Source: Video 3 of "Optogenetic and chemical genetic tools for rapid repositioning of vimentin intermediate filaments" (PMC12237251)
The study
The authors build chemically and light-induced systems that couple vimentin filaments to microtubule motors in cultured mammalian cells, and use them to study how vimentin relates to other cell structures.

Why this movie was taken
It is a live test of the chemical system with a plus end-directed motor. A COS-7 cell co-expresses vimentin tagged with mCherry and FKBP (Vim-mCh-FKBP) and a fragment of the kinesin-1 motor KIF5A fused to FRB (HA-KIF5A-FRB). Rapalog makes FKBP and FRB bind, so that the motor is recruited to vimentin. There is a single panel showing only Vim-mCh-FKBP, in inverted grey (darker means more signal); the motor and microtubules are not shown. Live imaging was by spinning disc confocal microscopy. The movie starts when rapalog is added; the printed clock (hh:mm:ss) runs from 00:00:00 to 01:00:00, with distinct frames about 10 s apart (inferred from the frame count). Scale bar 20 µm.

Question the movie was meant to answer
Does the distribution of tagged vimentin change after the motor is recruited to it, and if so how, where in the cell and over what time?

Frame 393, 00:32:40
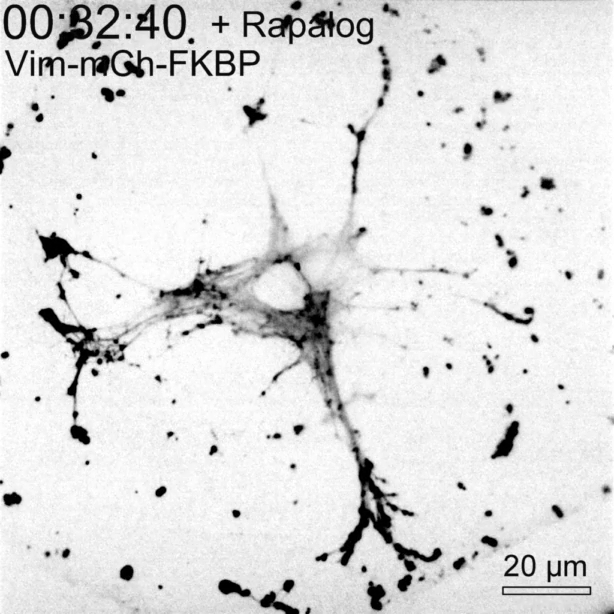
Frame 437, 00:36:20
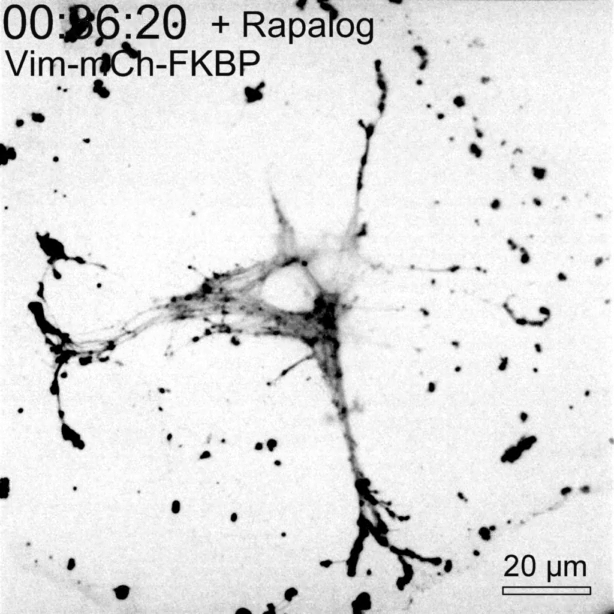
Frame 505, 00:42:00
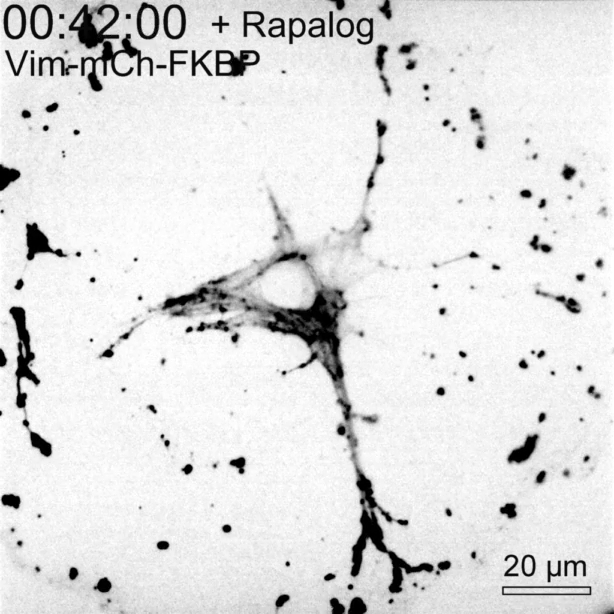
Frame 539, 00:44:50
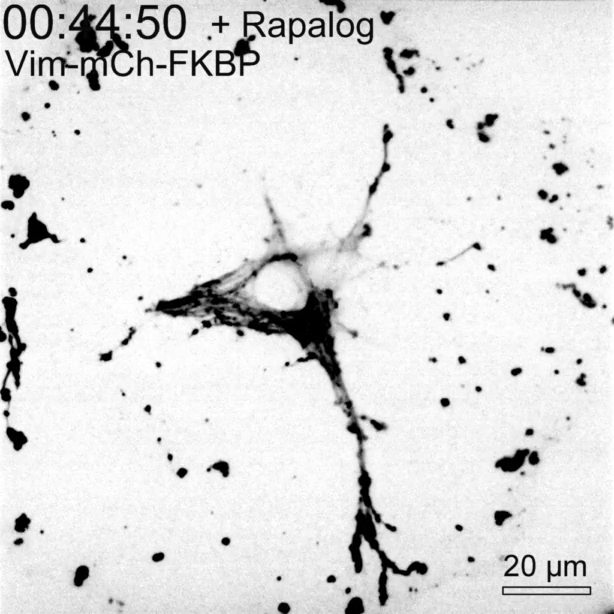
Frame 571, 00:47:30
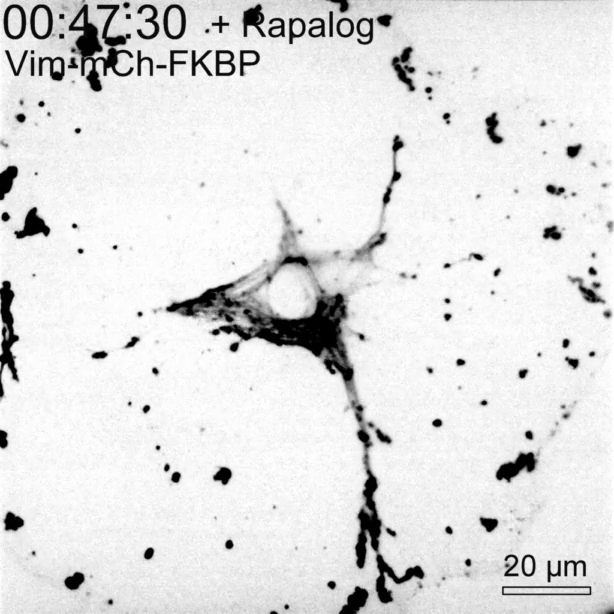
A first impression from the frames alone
Separate vimentin clumps coalesce and slowly round up, then the merged body starts to travel. Seen: at about 31–36 min several small bodies lie close together. They touch by about 37:40–42:00, form a lobed then comma-shaped body by 44:30, and become nearly circular by about 50–53 min. The body hardly moves during this time and is clearly moving outward by 54:50. Slow fusion followed by rounding resembles relaxation of a viscous droplet, which is unexpected for an intermediate-filament polymer. Inference: motors or crosslinkers may wind filaments into a compact coil, or the vimentin may have disassembled into a condensed, non-filamentous state. Rounding may also remove motors pulling on different tracks and so permit net transport.

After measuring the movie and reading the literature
Kinesin-pulled vimentin clumps merge; some round up
When a motor protein pulls apart the vimentin skeleton of a cell, loose pieces can stick together and tighten into a ball within minutes, but fewer than half of the contacts counted did so, and it is untested whether the balls are tangled filaments or liquid-like drops.

Decisive tests first: nothing here shows what the clumps are made of. FRAP, electron microscopy and unsaturated z-stacks are missing, and signal conservation cannot be checked because the clump is clipped and its pieces come into a single focal plane.

What is seen. Recruiting kinesin-1 to vimentin tears the network into a central mass and scattered clumps. Two main and two small bodies meet between about 37 and 44 min, form a comma-shaped body, and round with a time constant of 2.5 min into a disc about 3.5 um across. This is one body. An automatic, unchecked screen of two KIF5A cells found 45 contacts; 19 were round after about 6 min and 26 were not. Of contacts up to 200 px, 14 of 23 ended round, against 5 of 22 larger ones, though blur favours small objects.

The motion claim mostly fails. The body moved at 1.8 um/min while lobed, slowed as it rounded, stood still for about five minutes when already round, and then moved again. That restart is real, and 7 of 9 neighbours did not share it. But in 612 windows circularity hardly predicts speed (rho 0.07); related measures are weakly positive (0.11, 0.12), so a small effect remains possible.

Is it a liquid? The smooth rounding fits one. Against a simple liquid are one large clump that kept its elongated, lobed form for at least ten minutes and was still lobed near the end, one Video 2 body that elongated again, perhaps by rotation or added material, and one pair in Video 1 that touched and parted. Yet the large clump did become less elongated, as a slow viscoelastic body would. Two worm-like pieces in Video 1 shorten into compact bodies, and one bead leaves a strand in Video 3. I favour tangled filament fragments compacted by motors and cross-links, about 60%; a condensed state is about 20%. The cause is inferred.

The source shows the peripheral clusters (Figs. 1, 3, S1, S2) and describes a tug-of-war at microtubule crossroads and possible added cross-linking. I found no account of fusion or rounding. The nearest paper opened describes mutant keratin granules that are spherical, fuse about twice per track and travel. What is left as new is modest: a similar behaviour in kinesin-pulled vimentin, counted in two cells.

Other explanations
1. Liquid or viscoelastic condensate (about 20%). For: exponential rounding of the named body, 19 of 45 contacts round, slow loss of elongation of the large clump. Against: 26 of 45 not round, the large clump's long delay, one re-elongation, one separation. A drop that hardens with age or size is not excluded. Size against time to 63% is only weakly positive (r 0.36 and 0.33), no test of scaling either way.
2. Projection or rotation of flat or stacked pieces (about 12%). For: one plane, pieces entering focus, clipping. Against: five minutes of near-monotonic rounding, no piece re-emerging, the body travelling as a unit to the end.
3. Pieces attached to or wrapped round an organelle (about 8%): no channel shows it, untested.
4. Rounding frees motors for transport: not supported. The one body restarted only after rounding, which fits, but it was fast while lobed and paused while round; median speeds are 0.81, 0.73, 0.81, 0.84 um/min over four circularity bins; rho 0.07, p 0.07 on windows that are not fully independent. Among clumps of 120-400 px rho is 0.11, p 0.09, and within-track median rho is 0.12 over 39 tracks: all weakly positive, so a small effect is not excluded. The same method finds the area-circularity relation (rho -0.59).

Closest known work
PMC7840912 (opened at its fusion passages), the nearest: spherical mutant keratin-14 granules in MCF-7 cells; 62.7% of 820 tracks in one movie merged; 2.22 fusions per track over six cells. Same: intermediate-filament bodies meet, fuse and travel. Different: mutant keratin; inward, myosin-dependent movement; granules dissolve in about 30 min. Left as new: merging and, in 19 of 45 contacts, rounding of kinesin-pulled wild-type-sequence vimentin pieces, with a 2.5 min rounding time in one body.
PMC12237251 (source, opened): same movie; shows clusters, no fusion or rounding analysis found.
PMC8514506 (abstract only): viscoelastic control of condensate fusion; not vimentin.
PMC9664965, PMC5886247 (abstracts only): vimentin accumulation in disease or stressed fibroblasts; fusion not mentioned in the openings shown. A report of vimentin liquid droplets is recalled but was not returned by searches: an open lead that could lower novelty.

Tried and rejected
Rounding as trigger for travel: came out against, apart from the one restart. Rigid drift: 7 of 9 neighbours did not follow. Repeated frames: none. Signal conservation: untestable. Volume-conserving sphere fusion: final 190 px exceeds the 162 px predicted from frame 481, but clipping and focus prevent a verdict. Size scaling of rounding time: too noisy. Blinded checking of the 45 screened contacts, and a shape-speed test in Video 2, were not done.

